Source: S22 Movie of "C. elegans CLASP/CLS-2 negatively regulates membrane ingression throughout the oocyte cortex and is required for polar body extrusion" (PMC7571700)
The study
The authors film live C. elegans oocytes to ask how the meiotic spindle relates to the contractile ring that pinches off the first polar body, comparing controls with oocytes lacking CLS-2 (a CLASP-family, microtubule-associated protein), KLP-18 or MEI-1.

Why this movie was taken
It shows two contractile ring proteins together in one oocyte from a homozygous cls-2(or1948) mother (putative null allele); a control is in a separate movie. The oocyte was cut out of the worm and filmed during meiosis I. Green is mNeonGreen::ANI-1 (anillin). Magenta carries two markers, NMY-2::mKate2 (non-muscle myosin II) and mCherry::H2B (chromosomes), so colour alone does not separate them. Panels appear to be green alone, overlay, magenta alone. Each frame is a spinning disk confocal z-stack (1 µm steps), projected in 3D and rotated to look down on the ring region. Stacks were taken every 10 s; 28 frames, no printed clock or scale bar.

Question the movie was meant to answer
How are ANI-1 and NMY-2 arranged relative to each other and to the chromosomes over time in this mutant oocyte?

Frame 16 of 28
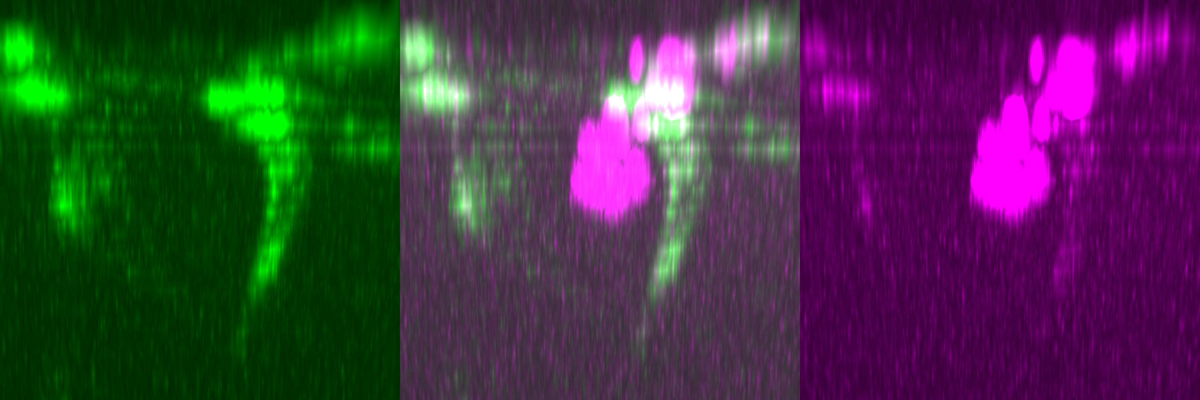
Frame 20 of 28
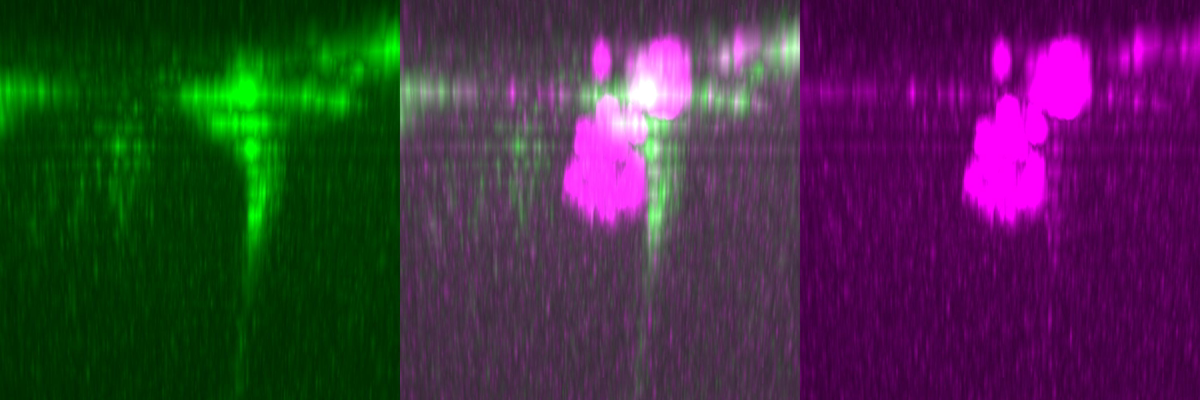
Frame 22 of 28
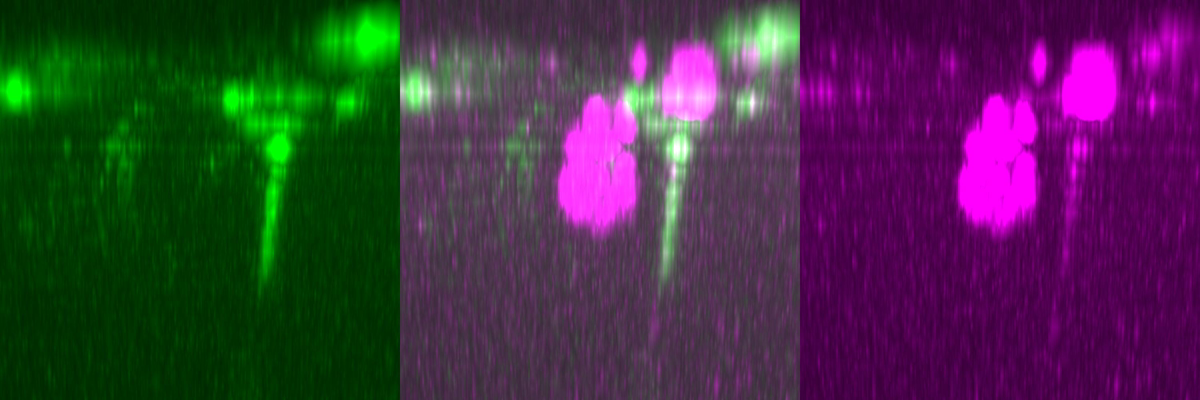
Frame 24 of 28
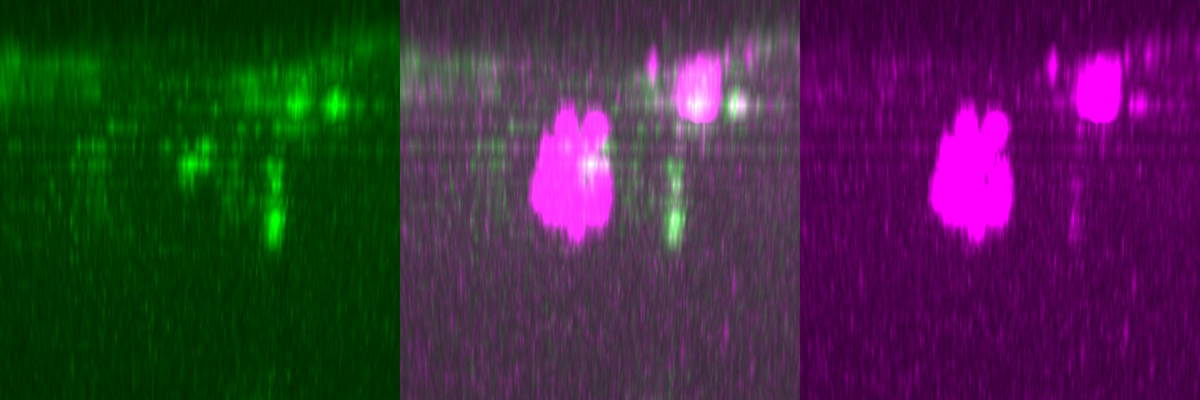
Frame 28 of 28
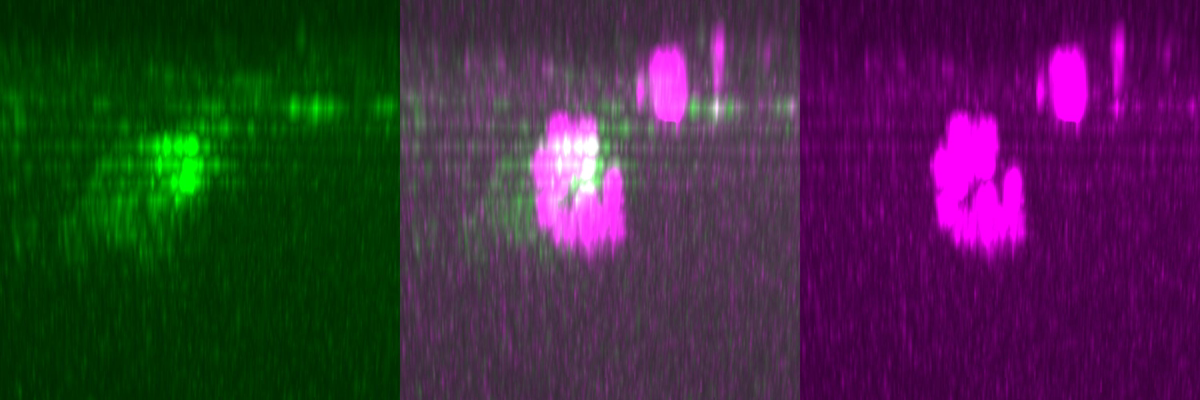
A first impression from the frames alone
ANI-1 appears first in a notch between chromosome lobes, and a cleft then opens along it. Seen: at frame 23 a tiny ANI-1 focus appears at the notch between the upper lobe and the main body of the larger mass. It grows there in frames 24-25. By frames 26-28 a dark diagonal cleft opens through the mass, with ANI-1 lying along it and over the neighbouring lobes. The earlier notes describe a patch over the mass, but not this placement or order. Inference: ANI-1 may be recruited between chromosomes, for example by midzone-like microtubules or proteins between homologs, or may sit on a small ectopic furrow pressing into the mass. The projection could also superimpose cortex on chromatin, and the lobes could be loosening independently.

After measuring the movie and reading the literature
Anillin gathers where a chromosome clump later splits
In one mutant worm egg, a spot of the ring protein anillin lit up close to a notch that was already present in the clumped chromosomes, and about 40 seconds later a gap opened through that spot; the authors already report that late furrows can push such clumps apart, and the old notch predicts the gap as well as anillin does.

In 1 of 1 oocyte in this movie, anillin (ANI-1) lights up within the outline of an unsegregated chromosome clump and a gap then opens through that spot. The same sequence was not found in the 4 other cls-2 oocytes with labelled ANI-1 that I viewed (S20, S26). Two tests the claim needs cannot be run: whether anillin lies at the depth of the gap (the clip is a rotated projection), and whether it is on membrane or causes the split. A third, whether anillin traces the cleft, came out against: random placements of the cleft shape match or beat its anillin in 9%, 19% and 34% of cases.

What is seen: in coordinates that move with the clump, anillin at the spot is flat until frame 21, then rises from 102 at frame 22 to 210 at frame 25, while the mirror position stays low until frame 26. Gap pixels jump from 113 to 401 at frame 26. At the spot itself anillin therefore leads visible opening by about 40 s.

But the notch is older than the anillin. A pit sits at nearly the same place on the clump in frames 15-23, about 15-20 pixels outward of the spot. That pit predicts later chromatin loss (top 4% of the clump) as well as or better than anillin does (top 3-13% for frames 24-25, 8-21% for frames 22-23). Magenta saturation can also hide an earlier gap.

The order is partly built in. The authors define the end of meiosis I as visible chromosome separation, and Fig 5B ends there on what is visibly this oocyte.

Other mutants agree only in part. A myosin focus grows as lobes part around it in S13 and in Fig 4B. S20 keeps anillin on the clump with no similar cleft. In S26, 2 of 3 oocytes spread their chromosomes away from anillin, the share covered falling to about 0.4; this is close to the proposed refutation.

The paper covers the nearest biology: late separation in cls-2 was always associated with an ingressing furrow that appeared to push the mass apart, and S8 Fig labels such a myosin structure. My best reading is residual furrow or cortex at a pre-existing seam, 65%; simple overlap in projection, 25%. Recruitment between chromosomes is 8%: the cleft looks myosin-poor, but from pixels chosen to be dark, and CYK-4 is low in this mutant. What is left as new is one oocyte's sequence. Single z planes, a membrane marker and H2B in its own colour would decide it.

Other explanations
1. Projection overlap: ANI-1 cap in front of or behind the mass, lobes loosening independently, about 25%. For: no clear enrichment along the cleft (9-34%); the old pit predicts the opening as well as ANI-1; 2 of 3 S26 oocytes spread away from ANI-1; one axis is lost. Against: the focus starts small, moves with the mass in frames 22-25, and its frame 24-25 peak falls in the top 3-13% of the mass for later loss. Untestable here without z planes.
2. ANI-1 recruited between chromosomes by midzone-like or inter-homolog proteins, about 8%. For: start inside the mass outline; AIR-2 raised on cls-2 spindles (Fig 7B); magenta per green in the darkest cleft pixels is 0.27-0.29 against 0.37-0.49 in the cable. Against: CYK-4 is near cytoplasmic level late in cls-2 (Fig 7D); the ratio comes from pixels chosen to be dark, so it is biased low; ANI-1 spreads off the chromosomes to the left.
3. Noise, bleed-through or display artefact, about 2%. Against: a rise of more than 100 grey levels, over 7 frames, with a near-flat mirror disc until frame 26; chromosomes give no such green there in frames 14-21.

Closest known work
PMC7571700 (opened; the source, nearest known): same mutant, same class of event, a furrow or atypical ring pushing the mass apart late in meiosis I, shown with PH membrane and NMY-2. Left as new: only the ANI-1 focus at the inner side of an older notch, 40 s before opening, in 1 oocyte. PMC10569601 (opened at ANI-1 and cls-2 passages): restates unseparated chromosomes and deep ingressions in cls-2; no ANI-1 cleft in the passages read. PMC10156168 (opened at anillin and midbody passages): PLK-1 in oocyte meiosis; nothing on ANI-1 between chromosomes there. PMC3325936 (abstract only): anillin-Ect2 and central spindle microtubules in human cells, a lead for the midzone rival.

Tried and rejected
Notch as new at frame 23: rejected, pit present from about frame 15. Green-magenta correlation in the mass: r -0.31 to 0 in frames 20-28, uninformative with saturation. Random placement of the cleft shape: no clear enrichment. ANI-1 peak as predictor of loss: good for frames 24-25, weaker for 22-23, never clearly better than the old pit. The frame 20-21 peaks in a check sit on the ring remnant at the upper edge, not the focus, so their high ranks are not used. NMY-2/ANI-1 ratio: lower in cleft, but pixels selected to be dark. First S13 area measure: window caught other structures, discarded; repeated within the mass, saturated focus area 2,394 to 6,566 px in frames 22-28, though green in the gaps is erratic (102-163). Automatic pit finder picked another notch at frame 24. Searches found no direct match; weak evidence of absence.

